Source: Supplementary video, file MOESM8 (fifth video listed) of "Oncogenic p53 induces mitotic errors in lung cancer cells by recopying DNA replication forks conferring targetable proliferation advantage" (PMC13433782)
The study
The authors study how p53 status relates to DNA replication and chromosome segregation in human lung cancer cells, comparing lines with mutant p53, the same lines depleted of p53 by shRNA, and lines with wild-type p53.

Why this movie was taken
It shows H460, a human lung cancer line with wild-type p53, filmed live as cells enter and exit mitosis. No drug or p53 depletion is described for it. Cells stably express GFP-tagged histone H2B (green), which labels chromatin. Left panel: green fluorescence alone, with the label H460 and white arrowheads (their meaning is not stated for this video). Right panel: the same field with green over a greyscale transmitted-light image. Spinning disc confocal; the figure legend gives 5 min per image, the methods 3 min with a 40x lens for segregation analysis, so the interval is unsure. The file has 33 frames; no clock or scale bar is visible in the frames seen.

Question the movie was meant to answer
How do the chromatin and nuclei of these wild-type p53 cells look and behave as the cells go through division?

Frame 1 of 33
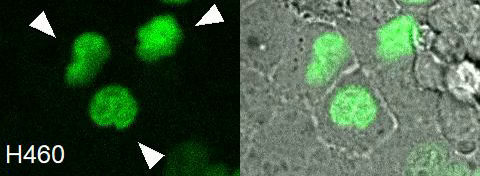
These H460 lung cancer cells carry GFP on histone H2B, a core nucleosome protein, so the signal follows the DNA itself through division. In a normal cycle, duplicated chromatin condenses, the nuclear envelope breaks down, spindle microtubules align the chromosomes, and the sisters separate once every kinetochore is attached. The chromatin then decondenses inside two new nuclei. Lagging chromosomes, bridges or micronuclei would reveal errors. Wild-type p53 does not drive these movements; in other work it arrests daughters after prolonged or disturbed mitosis [PMC4946878], and it also restrains the cycle after DNA damage. This line therefore serves as the comparison for cells with mutant p53.

None of the three arrowed cells has separate chromosomes or a metaphase plate: their H2B fills broad nuclei. The two upper nuclei look smooth and are probably in interphase. The lowest is coarser, with bright granules and a bright rim around darker patches, so it may be in late G2 or starting prophase, although nucleoli also leave dark patches. Its cell is still spread and polygonal against its neighbours, not rounded for mitosis. Its nucleus is notched, one neighbour's is elongated and bent, and the other's is lobed, so irregular nuclear outlines already exist before any division filmed here. The lobed nucleus is brightest, but its even texture gives no sign of condensation; thickness, DNA content or reporter expression could explain it. No micronuclei are evident beside these three.

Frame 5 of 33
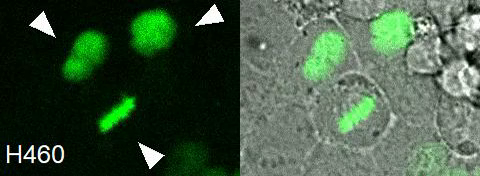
The lowest cell has entered mitosis and reached metaphase within four frame intervals (about 12 to 20 minutes, given the uncertain rate). Its chromatin first coarsened into clumps with a ragged outline, suggesting that the nuclear envelope had broken down or was about to. Kinetochore capture by microtubules and chromosome-arm pushing by motors probably then drew the clumps together, leaving a plate with a bulge at one end that is now straight and compact. No unaligned chromosome is visible in this optical plane.

The plate has also turned, so the spindle is probably rotating, perhaps through dynein pulling on astral microtubules at the cortex. The cell rounds late, losing its angular outline only as the plate tightens; cortical actomyosin tension and swelling pressure usually drive this.

Condensation within a single interval fits the coarse chromatin seen at the start: this cell was probably already in late G2 or early prophase. Its two neighbours remain uncondensed. The brighter nucleus has drawn in its side lobe and become rounder, but neither its brightness nor its texture has changed, so a change of outline is all that can be claimed.

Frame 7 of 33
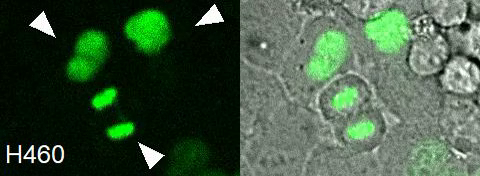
The dividing cell has passed from metaphase through anaphase and is now well into cytokinesis. One frame ago its chromatin was still a single plate, turned further and thickened; now two compact H2B masses of nearly equal total signal lie far apart, with a deep furrow between two rounding daughters. The checkpoint had probably been satisfied shortly before, letting APC/C trigger securin and cyclin B destruction so that separase could cut cohesin. Spindle elongation then pushes the sisters apart, and midzone signals to RhoA usually assemble the actomyosin ring that cuts between them.

Segregation is not perfectly clean at this moment. A thin, faint H2B strand crosses the gap between the masses, on the side where a knob projected from the last plate, and is brightest where it meets the lower mass. At mid-gap it carries only about 6% of the chromatin's brightness above background, but it is continuous and too strong to be noise. It is probably stretched, late-parting chromosome arms or a thin chromatin bridge, less likely an out-of-focus lagging chromosome; whether it persists will help decide.

Both neighbours still lack condensed chromosomes. The brighter nucleus has become rounder still and about 10% brighter over two intervals, while the other holds steady, so its chromatin may be compacting, although its texture remains even.

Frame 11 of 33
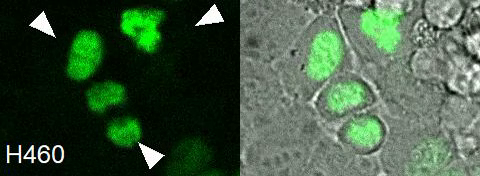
The daughters are leaving mitosis and rebuilding interphase nuclei. Their chromatin stayed compact, bent in one daughter, for one more interval, then widened into dimmer, rounded nuclei over the next three (about 9 to 15 minutes), roughly doubling in area. As Cdk1 activity falls, phosphatases reverse mitotic phosphorylation, the envelope re-forms and nuclear import drives swelling; the same H2B spread through more volume probably explains the dimming. The upper daughter's nucleus keeps a notched outline, so irregular shape can arise at mitotic exit. The thin strand between the masses was gone one interval after it appeared, leaving a small knob on the lower mass where it had joined. Its chromatin was therefore probably late-parting arms that drew in, though a thread broken or moved out of the plane would look the same. No micronucleus is visible.

Meanwhile, the brighter neighbour is entering mitosis. Its chromatin was nearly uniform two frames ago, then resolved into coarse, bright clumps around a dark gap with a ragged outline, suggesting late prophase or prometaphase. Its earlier rounding and slight brightening fit early compaction before clumps could be seen. The other neighbour remains in interphase, its bent nucleus smoothing into an oval.

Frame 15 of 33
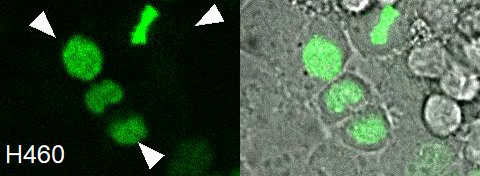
The second cell has aligned its chromosomes and is holding them at metaphase. Its clumped chromatin first opened into ragged arms around a gap, with one projection reaching sideways, then drew into a plate within two intervals (about 6 to 10 minutes). That confirms prometaphase, and the projection was probably a late-aligning chromosome or arm, since none lies apart from the plate in this plane. The plate then persists for at least two intervals with splayed ends, probably long arms spreading outside the spindle while their kinetochores stay central. Until the last attachments are made and APC/C becomes active, cohesin should hold the sisters together.

In the daughters, H2B stays diffuse. The upper nucleus has deepened its notch into a kidney shape, so decondensation has not smoothed it; uneven envelope reassembly or cytoskeletal pressure could explain this without missegregation. The remaining neighbour's nucleus has rounded from an oval and grown steadily grainier over the last two intervals. The second cell also rounded its nucleus before its chromatin clumped, so this neighbour is probably beginning to condense, although it has no distinct clumps yet.

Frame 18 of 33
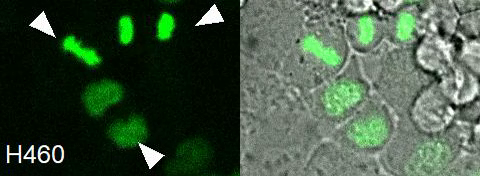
The second cell has separated its sister chromatids and is now dividing in two. Its plate held for one more interval, then split into two parallel H2B plates. Arms trailed inward at one end, mainly from one plate, and nearly closed the gap there, but within the next interval they were drawn in as the masses moved apart and compacted. No bridge or lagging chromosome remains in this plane, so the arms were probably just the last to part. Each mass now lies in its own rounded cell outline.

The third cell has gone from a grainy, rounded nucleus to a metaphase plate in three intervals (about 9 to 15 minutes): ragged clumps, then a bent, partly gathered mass, then alignment. This supports reading its earlier graininess as early condensation. All three arrowed cells have now entered mitosis, perhaps why they were marked.

In the first cell's upper daughter, the nucleus has enlarged and its notch has become shallower, so post-mitotic swelling is partly smoothing it after all.

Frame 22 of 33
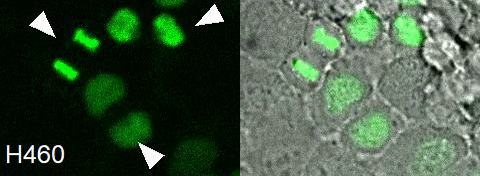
The third cell has entered anaphase and is dividing. Its plate stayed aligned for about two more intervals, then became shorter and thicker; one interval later, two well-separated plates of nearly equal signal lie in adjoining rounded daughters. The first cell's plate also thickened just before its split, so this is probably cohesin cleavage and early sister parting too close to resolve, although plate tilt could look similar. A very faint, blurred patch of H2B lies beside one end of one plate, on the side facing its sister. It does not span the gap and could be a trailing arm or out-of-focus chromatin. No bridge or distinct lagging chromosome is visible in this plane, so all three arrowed cells have now separated their chromatin without an obvious persistent error.

The second cell's daughters are decondensing their chromatin after about two intervals as compact bars. One nucleus has swollen to nearly round while its sister remains a smaller, brighter oval; slightly unequal timing of envelope re-formation and import could explain this, as could orientation or focus.

In the first cell's upper daughter, the notch has almost gone, supporting gradual smoothing during post-mitotic growth. Its sister did the opposite first: its nucleus became more deeply indented over two intervals and has only now partly filled out again.

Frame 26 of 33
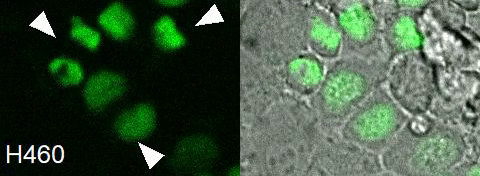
The third cell's daughters are leaving mitosis and reshaping compact chromosome masses into nuclei. The daughter farther from the second cell's pair kept a bar-like mass for one interval; within the next it bent and opened, and over two more it became a broad, dimmer ring around a chromatin-poor gap. Telophase chromosomes often form a disc or torus, with the hollow where spindle microtubules and the pole sat, so the daughter probably both tilted to show this hollow and began decondensing. A large nucleolus is less likely this soon. Its sister curved away from the cleavage plane, probably around its pole, then widened and dimmed, gaining a fainter lobe at one end. That lobe joins the main mass, so it is not evidence of a micronucleus.

The second cell's daughters remain unequal: one nucleus has enlarged and become angular, while the other has become notched and triangular. Irregular outlines thus follow another division without visible missegregation. The first cell's daughters are smoother, so the newer irregularities may also be temporary.

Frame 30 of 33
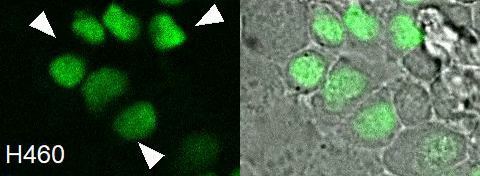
The third cell's daughters are consolidating their chromatin into continuous nuclei. In the ring-shaped daughter, the hollow persisted for two intervals, shrank sharply in the third and was gone by the fourth, leaving a round, nearly uniform nucleus. Decondensing chromatin and nuclear swelling, driven by import through the re-formed envelope, probably closed it, though a change of tilt could contribute. Its sister broadened more slowly into an oval. The sister's faint lobe stood out two intervals ago as a knob at about 40% of the nucleus's brightness, with no clear gap between them, and is now a dim shoulder on one side. It is probably out-of-focus or less dense chromatin of the same nucleus, although one plane cannot exclude a small body touching it.

The second cell's daughters stay irregular; one has gained a blunt point. The first cell's upper daughter has become angular and slightly concave again, so nuclear outlines fluctuate after mitotic exit.

Beside them, a large rounded cell without detectable H2B-GFP gave way within one interval to smaller rounded outlines, probably by cytokinesis. Two lie along its former long axis, and a third meets them at a common point. A neighbour already lay where the third appeared, so two daughters beside it are more likely, but a three-way division cannot be excluded without labelled chromatin.

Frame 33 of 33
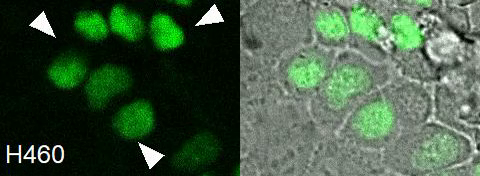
The third cell's daughters are moving from mitotic exit toward interphase, with nuclei and cell bodies changing on different schedules. The formerly ring-shaped daughter closed its chromatin hollow earlier; only now, over three intervals, does its tight, rounded outline give way to a broader, angular one. Weakening cortical tension and renewed substrate adhesion probably drive this spreading. Its nucleus becomes slightly wider and less crisply edged, possibly through flattening, though focus may contribute. Its sister's nucleus also broadens, and the dim shoulder merges into it, which supports a single nucleus.

The neighbouring H2B-GFP-negative cells also flatten against each other, as daughters do after cytokinesis, but this does not settle whether two or three came from that division.

One of the second cell's daughters loses its blunt point and becomes more oval, while the first cell's upper daughter stays concave, so nuclear shape remains changeable without a visible segregation error.

All three marked cells thus aligned and divided their chromatin without a persistent bridge, lagging chromosome or micronucleus visible in this plane; the first cell's strand and the second cell's trailing arms were each gone within one interval. That fits largely faithful segregation, but three divisions cannot establish an error rate or show that p53 is responsible.

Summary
Each marked H460 cell condenses its duplicated chromatin, aligns it on a spindle, parts the sisters and rebuilds two nuclei. Kinetochore attachment, the spindle checkpoint and cohesin cleavage are known to order these steps; only H2B-labelled chromatin and cell outlines are visible here. The movie spans 32 intervals, about 96 to 160 minutes at 3 to 5 minutes each.

The first cell reached metaphase by frame 5 (12–20 min) and had divided its chromatin by frame 7 (18–30 min). The second was condensing by frame 11 (30–50 min), aligned by frame 13 (36–60 min) and well separated by frame 18 (51–85 min). The third was aligned at frame 18 and separated at frame 22 (63–105 min). Daughter chromatin stayed compact for one or two intervals, then usually widened and dimmed over several more as nuclei re-formed. By frame 33, the third cell's daughters had re-formed nuclei, and one was visibly spreading again.

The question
The movie answers this partly. All three cells aligned their chromatin into a plate and separated it into two masses of nearly equal H2B signal (within about 10%; frames 7, 18 and 22). Small delays did occur: a thin strand crossed the first cell's gap at frame 7, and trailing arms nearly closed the second cell's gap at frame 17. Each was gone one interval later. No lasting bridge, lagging chromosome or separate micronucleus is visible through frame 33, whereas the companion movie of mutant-p53 H1975 cells (shCT) shows a small separate H2B body beside a daughter for several frames. Daughter nuclei decondensed but often stayed notched, angular or unequal in shape.

This fits faithful segregation, but small errors outside the plane or between frames could be missed. Three divisions give no error rate, and one division of each kind cannot be compared fairly, so p53's role remains untested. A nearby cell without H2B-GFP also divided (frame 27); a third outline beside its two likely daughters leaves open whether that division was two-way.

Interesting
1. Nuclear outlines fluctuated after divisions that left no visible error: the first cell's upper daughter was notched, smoothed, then became concave again (frames 11–33), while its sister became more indented before filling out (frames 18–22). Uneven envelope reassembly or cytoskeletal pressure could cause this. I am confident of the change in outline, not the cause. Lamin and actin imaging in three dimensions, with actomyosin inhibition after division, would test it.

2. One daughter of the third cell formed a chromatin ring that later closed, while its sister formed an oval (frames 24–30). A daughter in the H1975 shCT movie also has a central hollow, so the shape is not peculiar to this line. Tilt may explain the difference between sisters, or they may differ in reassembly timing. My confidence in a real difference is low; z-stacks with envelope, import and tubulin markers would distinguish them.

3. Three neighbours each took roughly five to seven intervals from visible condensation to separation, and divided within 15 intervals of one another. They may share recent ancestry, or the field may have been chosen for divisions. Confidence in synchrony is low; lineage tracking with cell-cycle reporters across unselected fields would test it.

